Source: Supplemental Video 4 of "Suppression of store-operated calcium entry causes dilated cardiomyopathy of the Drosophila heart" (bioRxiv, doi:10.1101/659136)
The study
The authors use RNAi to reduce Stim (a calcium sensor in the ER/SR) or Orai (a calcium channel in the plasma membrane) in the fly heart, and test what calcium entry through this pathway does in normal heart physiology. The heart is a muscular tube along the dorsal midline that pumps hemolymph.

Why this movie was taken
To examine heart contractility at the larval stage in an intact animal. It shows a third-instar larva with tinC-GAL4 driven Stim RNAi; a separate movie shows a larva with non-targeting control RNAi. Cardiomyocytes express tdTomato (R94C02 enhancer), imaged by widefield fluorescence through the dorsal cuticle, the larva being glued dorsal side down after brief cold exposure and recovery. Single panel, longitudinal view; grayscale is inverted, so fluorescence appears dark. Acquired at 200 frames per second, played at full frame rate; printed clock runs from 0.000 to 5.980 s. Scale bar 50 µm.

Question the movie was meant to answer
How does the heart of this larva move over time, and how wide is it when relaxed and when contracted?

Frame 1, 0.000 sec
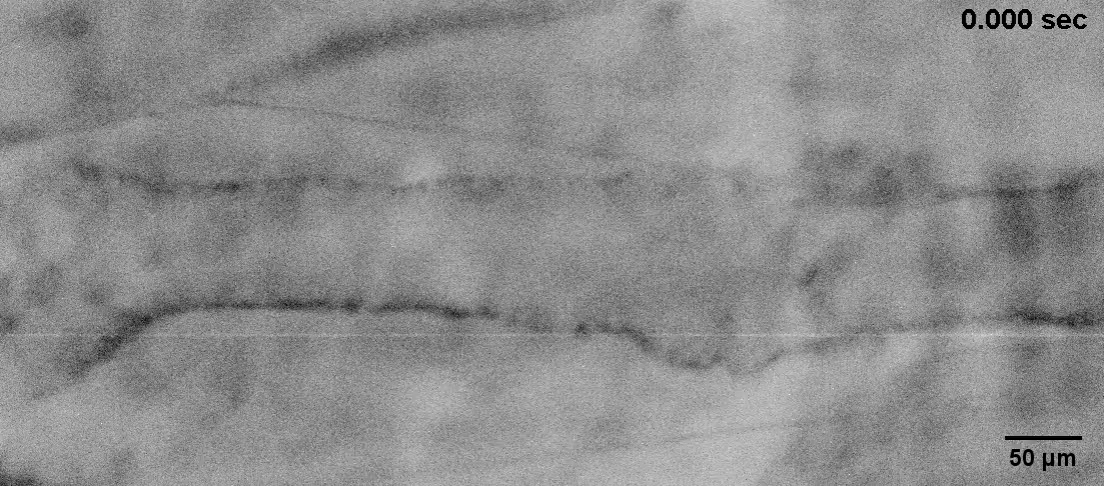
The larval heart is a tube of paired cardiomyocytes along the dorsal midline. Their tdTomato marks the two side walls, seen here as two roughly parallel lines with the hemolymph-filled lumen between them. The oblique strands reaching toward the tube are probably alary muscles, which suspend it from the body wall.

In each beat, calcium entering across the plasma membrane triggers more release from the SR, myofibrils shorten and the walls move inward; SERCA then pumps calcium back and the tube reopens, helped by elastic recoil and its suspension. Stim senses falling SR calcium and opens Orai, a route that could refill the store. With Stim knocked down by tinC-GAL4, the test is whether the cardiomyocytes can still contract fully and rhythmically, and relax fully. The control larva is in a separate movie, so this one alone cannot assign a cause.

At this instant the walls are about 75–80 µm apart along the straight stretch and about 120–125 µm apart where one wall bows outward. That bulge may be a segmental feature or a local slackness of the wall. A single frame cannot tell systole from diastole: an open lumen fits relaxation, but also a wide tube held in contraction.

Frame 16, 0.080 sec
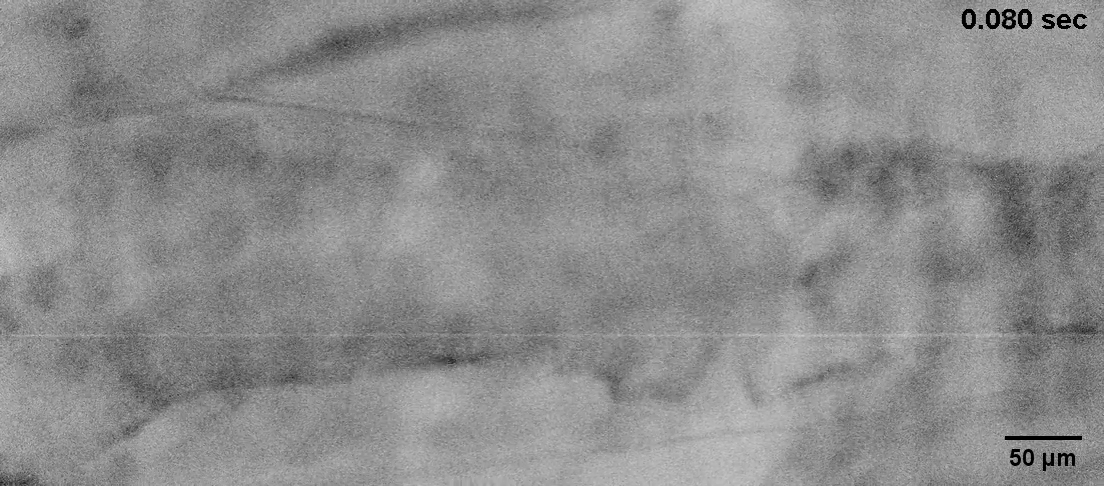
The cardiomyocytes are relaxing, and the heart is refilling. Along the straight stretch the walls hold nearly still for about 20 ms, then both move apart, fastest after 40 ms, from 75–80 µm to roughly 170 µm. The upper wall blurs as it moves out, so that width is approximate, but its dim edge travels outward about as far as the lower wall. The open lumen at 0.000 s was therefore the contracted state. This tube keeps a wide lumen at systole, yet more than doubles its width on relaxing, which argues against weak shortening.

Relaxation is not simultaneous. The stretch on the left opens first, while the right end barely moves until about 60 ms. Cells activated earlier probably release tension earlier, as SERCA lowers their cytosolic calcium and elastic suspension pulls the walls outward. This fast opening argues against a permanently stiff or dilated tube. The straight wall has nearly caught up with the bulge, suggesting the bulge was a poorly indrawn or tethered stretch during contraction.

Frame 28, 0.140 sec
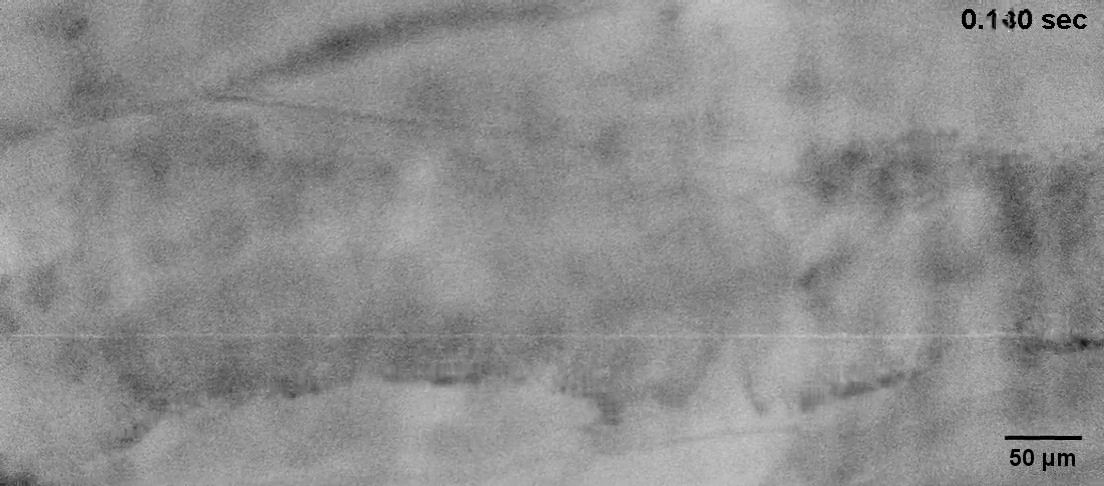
The heart is in late diastole: the walls are still moving outward but slowing, as expected once cytosolic calcium has fallen, most cross-bridges have detached and filling is stretching the wall toward a balance with its suspension. The lower wall midway along the tube shifts about 9 µm in all, almost entirely in the first 40 ms. The opposite wall is out of focus, but its dim outer edge now lies close to the thin oblique strand, which puts the left stretch at roughly 180 µm.

The right end, which lagged earlier, catches up: its lower wall moves about 10 µm, mostly in the first 20 ms, then nearly stops. Its upper edge also retreats, so this stretch widens from about 105 to roughly 135–140 µm.

The thin oblique strand beyond the upper wall has moved outward about 3 µm over this filling, most of it before 0.080 s, while the tissue farther out stays still. The wall motion is therefore cardiac rather than the larva shifting, and the strand is mechanically coupled to the beat, as an alary muscle or its elastic fibre would be, though displaced hemolymph could also move it.

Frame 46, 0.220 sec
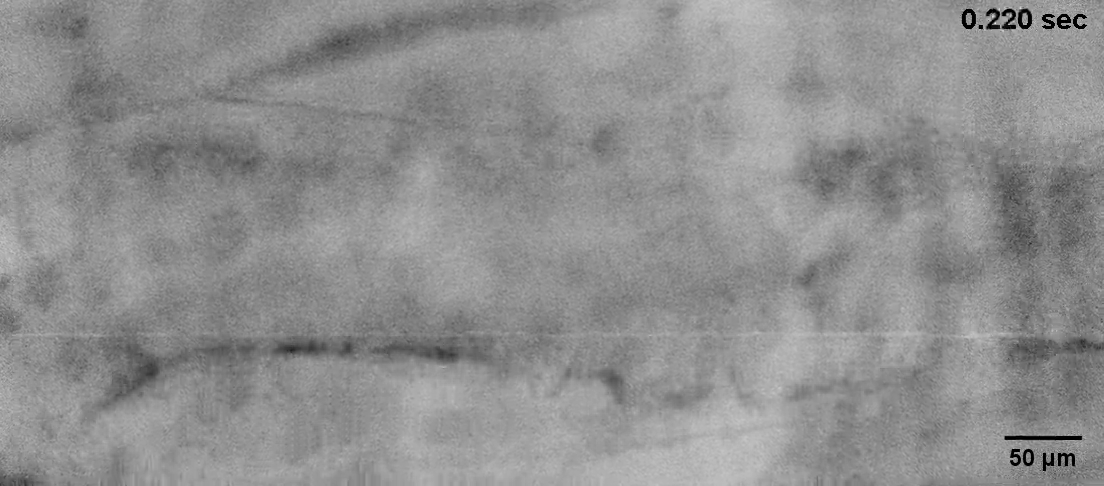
A new contraction begins after a short diastolic rest. The lower wall scarcely moves until about 0.18 s, which suggests filling had nearly reached its balance, although the stored images from 0.140 to 0.170 s are identical, so this rest cannot be timed exactly. The left stretch of that wall then moves inward by roughly 25 µm over the last 40 ms, slowly at first and then faster, as expected when calcium entry triggers SR release and cross-bridges are recruited. It also sharpens from a blurred band into a dense line, partly because it returns to focus.

Activation is not simultaneous: the middle follows with a smaller shift, and the right end has barely moved. Contraction therefore starts on the left, as relaxation did, which supports my guess that cells activated earlier relax earlier. Stim-depleted cardiomyocytes here can still start and pass on a beat.

At the far left, an oblique strand stays joined to the wall as it is drawn in, perhaps an alary attachment. The upper wall remains too indistinct for a reliable width, and contraction is unfinished.

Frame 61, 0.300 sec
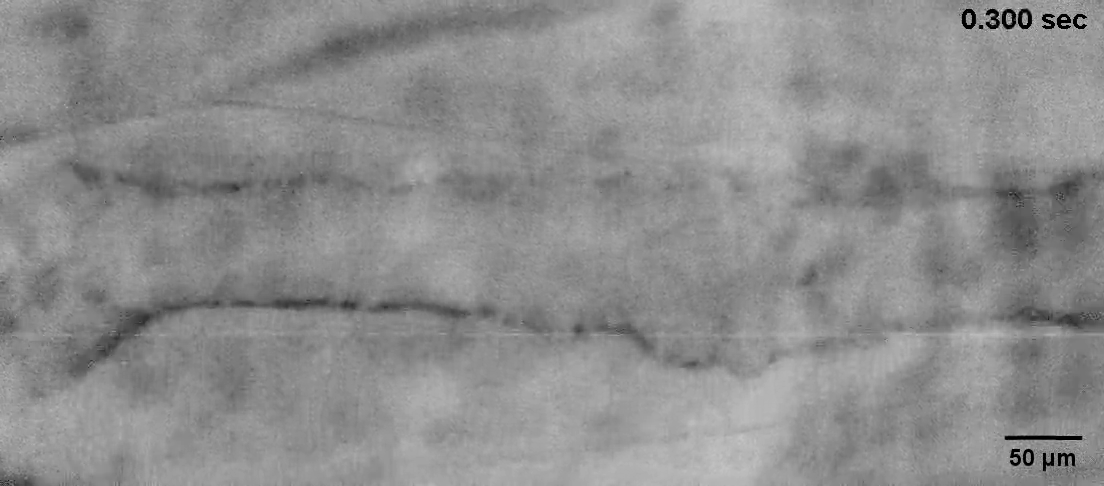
The heart completes this contraction and reaches systole. Along the left stretch, the lower wall travels about 28 µm further inward, half of it in the first 20 ms, then slows almost to a stop after 0.28 s. Cross-bridge force is probably now balanced by wall load and suspension, while SERCA and calcium extrusion begin to limit activation. The upper wall moves inward too and sharpens, giving a reliable width of about 76 µm, matching the 75–80 µm at 0.000 s.

With a relaxed width of roughly 180 µm, the diameter of this stretch falls by more than half. Shortening is therefore strong; the large residual lumen points instead to a wide tube, which only the control can put in context.

The right end, barely moving before, now narrows to 80–90 µm, so activation reached it. The bulge is drawn in but reappears at about 120 µm, suggesting a fixed structural or tethered site. Systole to systole takes roughly 0.3 s, provisionally 3–3.5 beats per second.

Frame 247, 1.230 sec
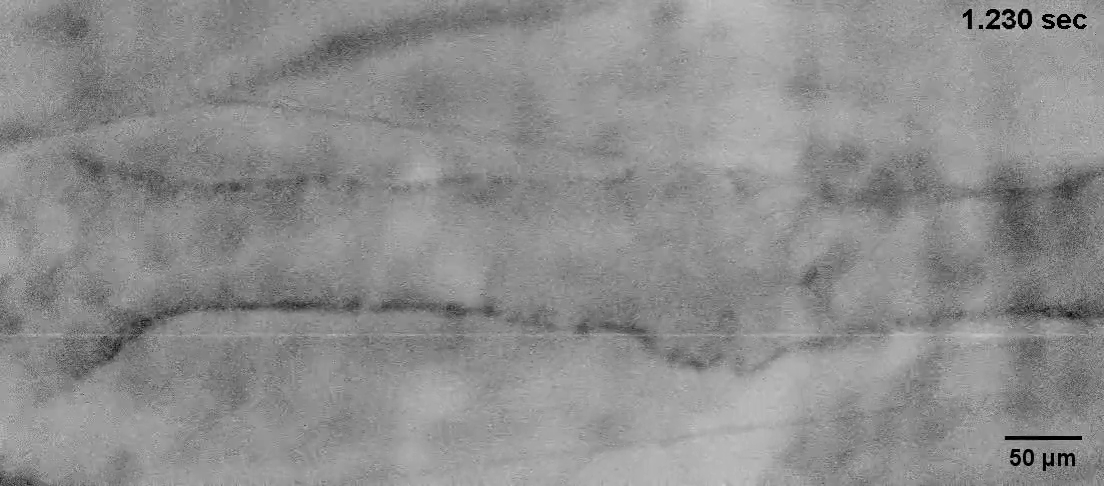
The heart is back in systole, about three beats after the last note if the rhythm held. Its tissue state is essentially unchanged: the left stretch is about 78 µm wide, against 76 µm before, and the bulge is still near 120 µm. The beat ending here lasts about 0.3 s (0.930 to 1.230 s), supporting roughly 3.3 beats per second. Its lower wall again swings by about 50–55 µm, so these Stim-depleted cardiomyocytes probably reload enough SR calcium to keep the stroke constant over this second.

Activation order also repeats. At 1.120 s the left stretch is already shortening while the right end remains relaxed; after 1.190 s the left has almost stopped while the right still narrows, which fits a conducted wave.

During filling, the wall at the bulge breaks into inward-pointing folds, then closes into a nearly continuous outline at systole. I called it a tethered site; it may instead be an ostium, the valve admitting hemolymph, though no flow is visible.

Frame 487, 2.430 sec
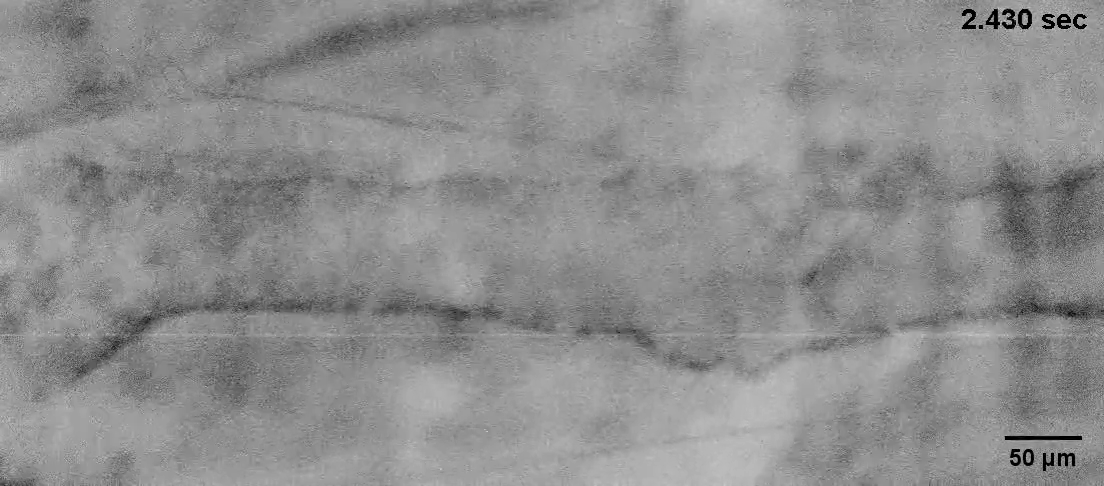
The Stim-depleted heart keeps its rhythm, but one contraction in this stretch falls short. At 1.51 s, on time and after a normal filling, the left lower wall stops about 6 µm early, so that stretch narrows only to about 87 µm instead of 76–78 µm. The bulge is also drawn in less, and the right end peaks about 60 ms after the left rather than the usual 30–40 ms. The surrounding tissue does not move, so a shift of the larva is an unlikely cause. Weaker SR release, slower conduction or a change in load could each produce this; calcium is not imaged, so I cannot choose, and one odd beat cannot be blamed on the knockdown.

The next beat, at 1.83 s, regains full stroke, and by 2.430 s the left stretch is again about 78 µm wide. Whatever failed recovered within one cycle, so SERCA recycling probably sustains most beats. Relaxation and contraction each take a little over 0.1 s, separated by a short diastolic rest.

Conduction order repeats: by 2.360 s the left lower wall has moved about 25 µm inward while the right end has barely started. The folds at the bulge reappear during filling and close as contraction proceeds, which suits an ostium, although passive buckling remains possible.

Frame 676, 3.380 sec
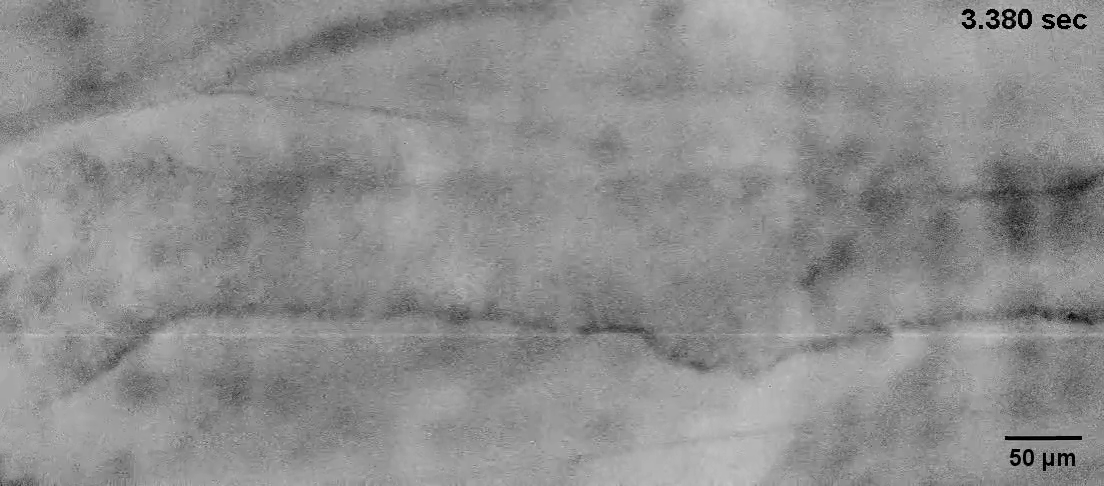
The Stim-depleted heart is at or near systole again, with its rhythm kept but its last contractions shallower. The cycle lasts slightly over 0.3 s, and 0.95 s since the last note fits three beats at about 3.2 per second. At the 3.04 s systole, and less so here, the left stretch stops short, leaving a width nearer 85–90 µm than 78 µm, although the upper wall is faint.

Meanwhile the surrounding tissue has slid about 4–5 µm relative to its place at the start, and the lower wall lies a few micrometres farther out in diastole as well as in systole. A movement of the larva that changes the view of, or the load on, the heart is therefore a likely cause. Failing calcium release cannot be excluded, but need not be invoked.

Contraction remains brisk: between 3.260 and 3.300 s the left wall moves inward about 30 µm, its fastest step. That suggests rapid, well-synchronised SR release, so the store is probably still refilled each beat.

The right end again lags. At the bulge, the inward folds fade during these fillings and the wall bows out more smoothly (2.9–3.2 s). That weakens the ostium reading, unless the movement has simply turned the flaps out of view.

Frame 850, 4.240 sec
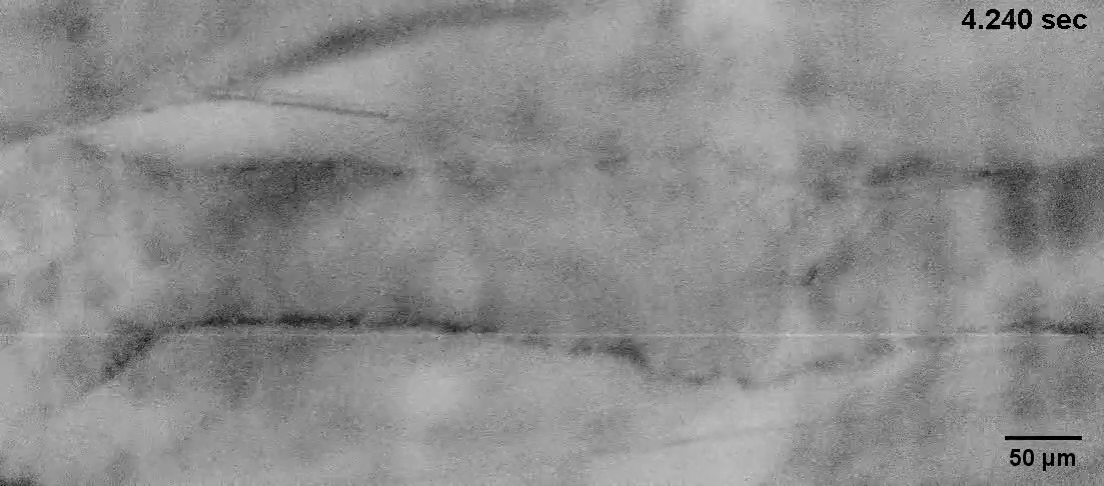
The Stim-depleted heart is late in another contraction and has recovered its full stroke. The left stretch measures about 100 µm now because shortening is unfinished. At the preceding systole (3.98–4.02 s) both walls were sharp and it narrowed to 75–80 µm, as at the start. The recovery comes as the displaced surrounding tissue slides back most of the way, which supports larval movement, rather than tiring cardiomyocytes, as the reason for the shallower beats.

The walls reach the same mid-contraction position at 3.940 and 4.240 s, giving a 0.30 s period, about 3.3 beats per second. The lower wall swings about 55 µm and the upper wall nearly 50 µm, so this stretch is about 180 µm wide when relaxed.

Systole is held for about 40 ms before rapid relaxation, so cross-bridge force probably outlasts the calcium peak briefly before SERCA clears it. Over four seconds, neither SR release nor reuptake shows signs of progressive exhaustion.

The right end again shortens and relaxes after the left, and the bulge's inward folds are again visible during filling.

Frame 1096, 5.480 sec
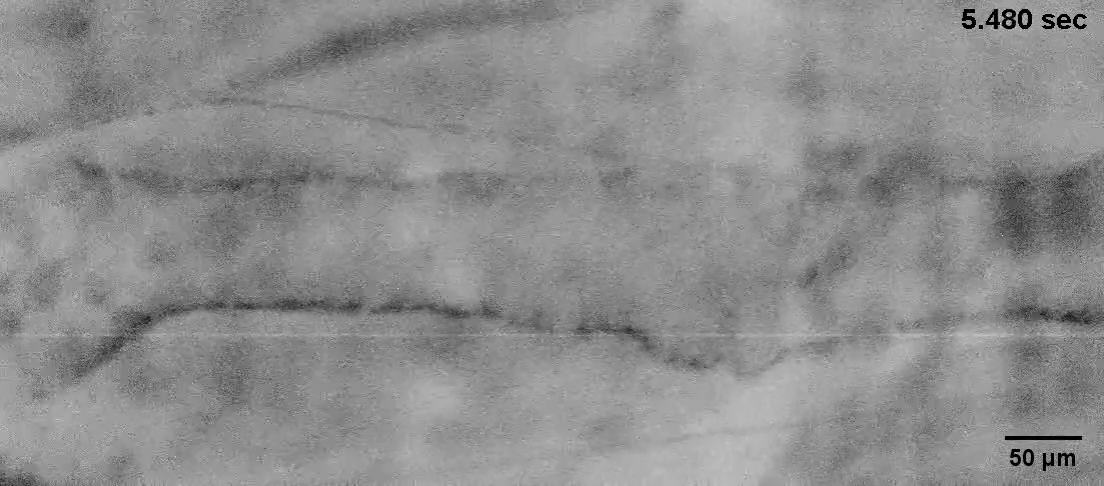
The Stim-depleted cardiomyocytes keep the same beat, with no change in rhythm, stroke or tone. The heart here is near systole, with the left stretch about 80 µm wide; one beat earlier it reached 75–80 µm, as at the start. The walls pass the same mid-contraction position at 4.240 and 5.440 s, so the 1.20 s between fits four beats of 0.30 s, as expected from a steady pacemaker.

The lower wall swings about 55 µm and relaxes as briskly as it contracts, roughly 30 µm in the fastest 40 ms of each. Calcium removal is therefore probably not grossly slowed, though elastic recoil also drives reopening. With the upper wall retreating almost as far as the lower one, relaxed width is about 180–185 µm and shortening of this stretch is a little under 60%.

The right end still lags in both phases. In larvae the rhythm arises in the caudal, true-heart part of the vessel (PMC7825143), so the left is probably posterior.

Any knockdown effect may lie in chamber size rather than failing beats; only the control can tell.

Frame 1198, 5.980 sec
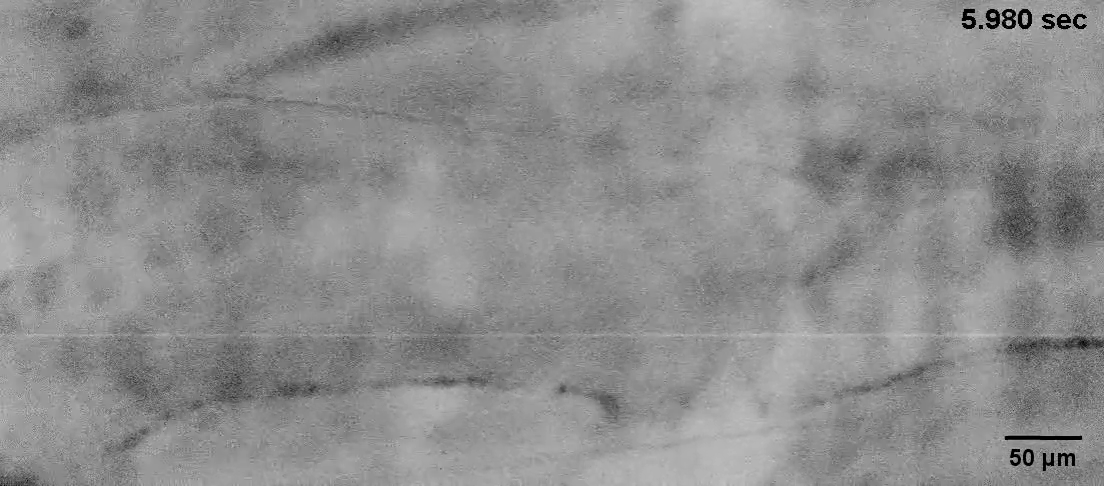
The Stim-depleted heart ends the movie relaxed and refilled, having completed another full beat. The lower wall returns to its 5.680 s diastolic position, so the period is still 0.30 s. It moved about 25 µm inward within 40 ms, held systole near 5.80 s, then relaxed fastest between 5.84 and 5.87 s and settled by about 5.95 s. Apart from the passing shallow beats, six seconds show no lasting drift: about 3.3 beats per second, and a left stretch 75–80 µm wide contracted and about 180–185 µm relaxed, though the diastolic upper wall is a dim edge rather than a line.

At 5.720 s the left stretch is half contracted while the right end is still relaxed; at 5.870 s the right end is still contracted while the left has mostly reopened. Over many beats the lag is about 20–35 ms in both phases, suggesting conduction at very roughly 15–25 mm/s.

The bulge's wall stays interrupted through diastolic rest, as an open ostium might, though loss of focus could contribute. SR calcium cycling is probably sufficient for nearly every beat; whether knockdown enlarges the chamber needs the control.

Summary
The larval heart is a tube of cardiomyocytes that squeezes hemolymph along as calcium entry and SR release shorten its myofibrils. It reopens as calcium is cleared, helped by elastic recoil. This Stim-knockdown heart began in systole (0.000 s), relaxed, rested and contracted again by 0.300 s. Nineteen further contractions followed, the last near 5.79 s, 0.29–0.32 s apart, and the heart ended relaxed at 5.980 s.

Contraction and relaxation both began on the left and reached the right end about 20–35 ms later. A thin strand beside the tube moved about 3 µm with every beat, as a suspending fibre would. At the bulge the wall folded inward during most fillings and closed at systole.

Stroke was not strictly constant. One contraction at 1.51 s fell short along the whole tube while the surroundings stayed still, and the next was normal. A second shallower run, from about 2.7 to 3.4 s, came while surrounding tissue slid about 4–5 µm and ended as it slid back. SR cycling probably supports each beat, but calcium was not imaged.

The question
This heart beats regularly at about 3.3 per second, contracting and relaxing in a little over 0.1 s each, with short rests between. Its left stretch is 75–80 µm wide contracted (0.300, 1.230, 5.480 s) and about 180–185 µm relaxed (5.680, 5.980 s), a shortening of nearly 60%. The right end goes from about 140–145 to about 80 µm, roughly 43%. Relaxed widths are good to perhaps 10 µm, because the upper wall blurs into a dim edge, though it can be followed through every beat.

The separate control larva beats about 2.5 times per second; where both walls could be followed, it is about 50–65 µm wide contracted and 140–165 µm relaxed, also shortening by about 60%. The knockdown heart here is thus wider in both phases with similar fractional shortening on the left. These are single animals, and the segments may not match, so a Stim effect on chamber size is suggested, not established.

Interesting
1. The beat travels left to right at roughly 15–25 mm/s, and relaxation follows the same order (5.720 and 5.870 s). This could reflect gap-junction conduction from a pacemaker. The rhythm arises caudally in larvae (PMC7825143) and the heart proper is wider than the aorta in front of it (PMC5044875), so the wider left is probably posterior. I am confident of the order, less so of the speed. Calcium imaging with body orientation marked would test it.

2. The bulge's wall folds inward during filling and closes at systole, as an ostium, the hemolymph inlet, would. The folds faded between about 2.9 and 3.5 s while filling continued, so my confidence is only moderate: buckling or a change of view could look similar. Tracking fluorescent beads in the hemolymph, or labelling ostial cells, would decide.

3. The single weak beat at 1.51 s reached the right end late (about 60 ms after the left, usually 30–40 ms) and recovered at once. It could mean briefly reduced SR release, slowed conduction or altered load; the still surroundings argue against larval movement, which is the likelier cause of the run near 3 s. My confidence that it is cardiac is moderate; that it is due to knockdown, low. Longer paired recordings with calcium imaging and a fixed cuticle landmark would separate these.

